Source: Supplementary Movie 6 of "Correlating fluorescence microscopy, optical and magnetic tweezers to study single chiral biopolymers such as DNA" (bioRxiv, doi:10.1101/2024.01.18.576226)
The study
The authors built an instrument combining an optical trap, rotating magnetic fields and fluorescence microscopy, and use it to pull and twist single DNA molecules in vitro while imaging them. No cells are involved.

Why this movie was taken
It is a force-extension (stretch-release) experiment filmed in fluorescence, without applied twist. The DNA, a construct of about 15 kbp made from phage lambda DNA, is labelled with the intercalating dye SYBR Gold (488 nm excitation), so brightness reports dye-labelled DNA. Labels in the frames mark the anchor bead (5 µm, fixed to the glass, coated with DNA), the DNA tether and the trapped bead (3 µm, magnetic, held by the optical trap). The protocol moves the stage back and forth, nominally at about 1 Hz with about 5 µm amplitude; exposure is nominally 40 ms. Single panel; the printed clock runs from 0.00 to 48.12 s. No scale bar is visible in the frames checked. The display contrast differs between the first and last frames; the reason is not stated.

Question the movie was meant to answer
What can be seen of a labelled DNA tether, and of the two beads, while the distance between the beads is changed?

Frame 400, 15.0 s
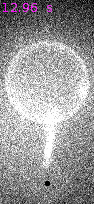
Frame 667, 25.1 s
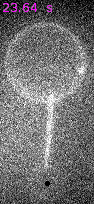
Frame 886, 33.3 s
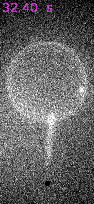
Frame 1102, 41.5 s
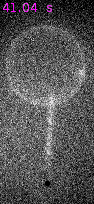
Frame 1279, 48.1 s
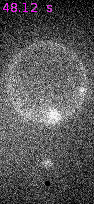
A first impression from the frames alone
The taut tether carries more SYBR Gold signal per unit length than the slack tether. Seen: the strand is brightest near full stretch (18.84, 30.60 and 42.24 s on the printed clock). My notes measured about 1.3 to 1.7 times the slack signal per unit length, while the anchor's coat, which bears no tension, does not brighten. Established: a fixed amount of dye spread over a longer strand should give less signal per length, and tension favours intercalation. Inference: the tether may take up dye on each stretch and shed it on release. This makes the unloaded coat an internal control within one movie. Focus, tilt out of the image plane and dye orientation are live alternatives.

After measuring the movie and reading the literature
Stretched dye-labelled DNA brightens, with a lag
In all eight stretch cycles of one filmed DNA molecule, the dye-labelled strand glowed more per unit length when pulled tight (about 1.5 times in seven of the eight), and the glow trailed the pull by about a quarter of a second; the cause is untested, and known tension-driven dye binding could give only part of it.

What cannot be tested comes first: this movie has no dye-free or covalent-dye control, no second cycling rate and no focus record, and no other opened movie stretches a labelled tether. The cause therefore stays inferred, and everything below concerns one molecule.

A fixed amount of dye should look fainter per unit length when a strand is pulled out. Here the taut tether carries about 1.57 times the slack signal at the same image rows. Taut beats slack in 8 of 8 cycles, though the first, just after refocusing, shows only 1.06. Total visible signal rises about 2.4-fold. Strand width barely changes. The first reader's observation stands.

Two further facts matter. The brightness lags: at equal bead separation it is higher on release than on stretch in 8 of 8 cycles, by 17.0±1.7%, with a lag of 0.236±0.013 s. This vanishes at the slack end. Bead displacement shows no lag, but that rests on one brightfield cycle. And the brightening is uneven, about 1.2-fold near the anchor and 1.7-fold near the trapped bead.

Unloaded DNA on the moving anchor is a partial control. A bright spot changes only 1.03-fold; its hysteresis is 5.7±3.1%, positive in 6 of 8 cycles, and the coat's is indistinguishable from zero. So a shared stage or focus effect may supply part of the lag, but probably not all.

Dye exchange is plausible: 25 nM free dye is present, published SYBR Gold residence is near 0.6 s, and those constants with forces near 4 pN predict a 0.29 s lag. Three results oppose it as the whole story. Predicted bound dye rises only 1.13- to 1.23-fold. Predicted dye is lowest about 1 s after slack, whereas the measured total is lowest at slack. Uniform tension cannot make a gradient. The rest is probably focus, as the trapped bead's appearance changes near full stretch, dye alignment (inference) and an 8-15% background rise. At rupture the unloaded coil resembles the slack total, but that is one event and heavily clipped.

Fig. 4c shows such frames unremarked; Fig. 5 and Supplementary Fig. 13 do not address fluorescence against extension. Nearest work, PMC4557362, established tension-driven SYBR Gold uptake at 6-60 pN. What is left as new is brightness over repeated low-force cycles, and its lag: a modest new case of a known kind. Decisive tests: covalent or washed-out dye, varied cycling rate, z-stacks at fixed extension.

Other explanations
1) Focus/tilt, slack tether partly out of focus near the trapped bead: fits the gradient and the bead's brightened interior near full stretch in brightfield (about 140-150 to 170); against: unchanged width. Contributor 0.6. 2) Stage z drift or backlash with hysteresis: could mimic the lag; the anchor spot leans the same way (5.7±3.1%) but less than the tether, and the ring is null. No z record, so not excluded; 0.35 that it causes the lag. 3) Dye orientation: straightening could raise absorption by up to about 1.3x (my estimate) if light is polarised across the tether; polarisation not found in the text; no lag expected. Contributor 0.4. 4) Illumination: background near the tether rises about 8-15% on stretch and the lower-left corner about 25%. In the corner the hysteresis is opposite in sign to the tether's (84.8 stretch, 80.7 release). Small contributor. 5) Static falloff or display rescaling: not the main cause (fixed rows, small background change). 6) Slack strand hidden at the anchor: after the single rupture the coil (17,000-21,000 by aperture, 20,000-31,000 by fit) plus remnant (about 5,000) is nearer the slack total (26,000-29,000) than the taut one (57,500-63,000), but 49-81 clipped pixels make this n=1 test weak.

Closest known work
Nearest: PMC4557362 (opened; Nat Commun 2015): SYBR Gold coverage and fluorescence rise with tension, mainly by slower dissociation. Same: dye and physics. Differs: equilibrium/constant tension, 6-60 pN. Left as new: brightness over repeated cycles below about 4 pN, with a lag. PMC5736724 (opened): YO-PRO DNA brightens gradually while stretched up to overstretching, at much higher forces. PMC8136779 (opened): SYBR Gold fluorescence linear in bound dye up to 2.5 µM, so relief of quenching is unlikely. PMC10980717 (opened by keyword): published version of the source. PMC3799460, PMC8518596 and PMC10783501: search results only.

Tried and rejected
Static illumination falloff (fixed rows). Lateral blur (windows of 8, 11, 12 px and fitted sigma). Duplicated frames (minimum difference 38, median 41). Zero level from noise variance extrapolated to -100 and was not trusted. My earlier claim that the signal minimum matches the exchange model is withdrawn: it used per-row signal, whereas total signal does not lag at its minimum. First bead fit returned nothing. First spot aperture was misplaced and replaced. Self-quenching disfavoured.

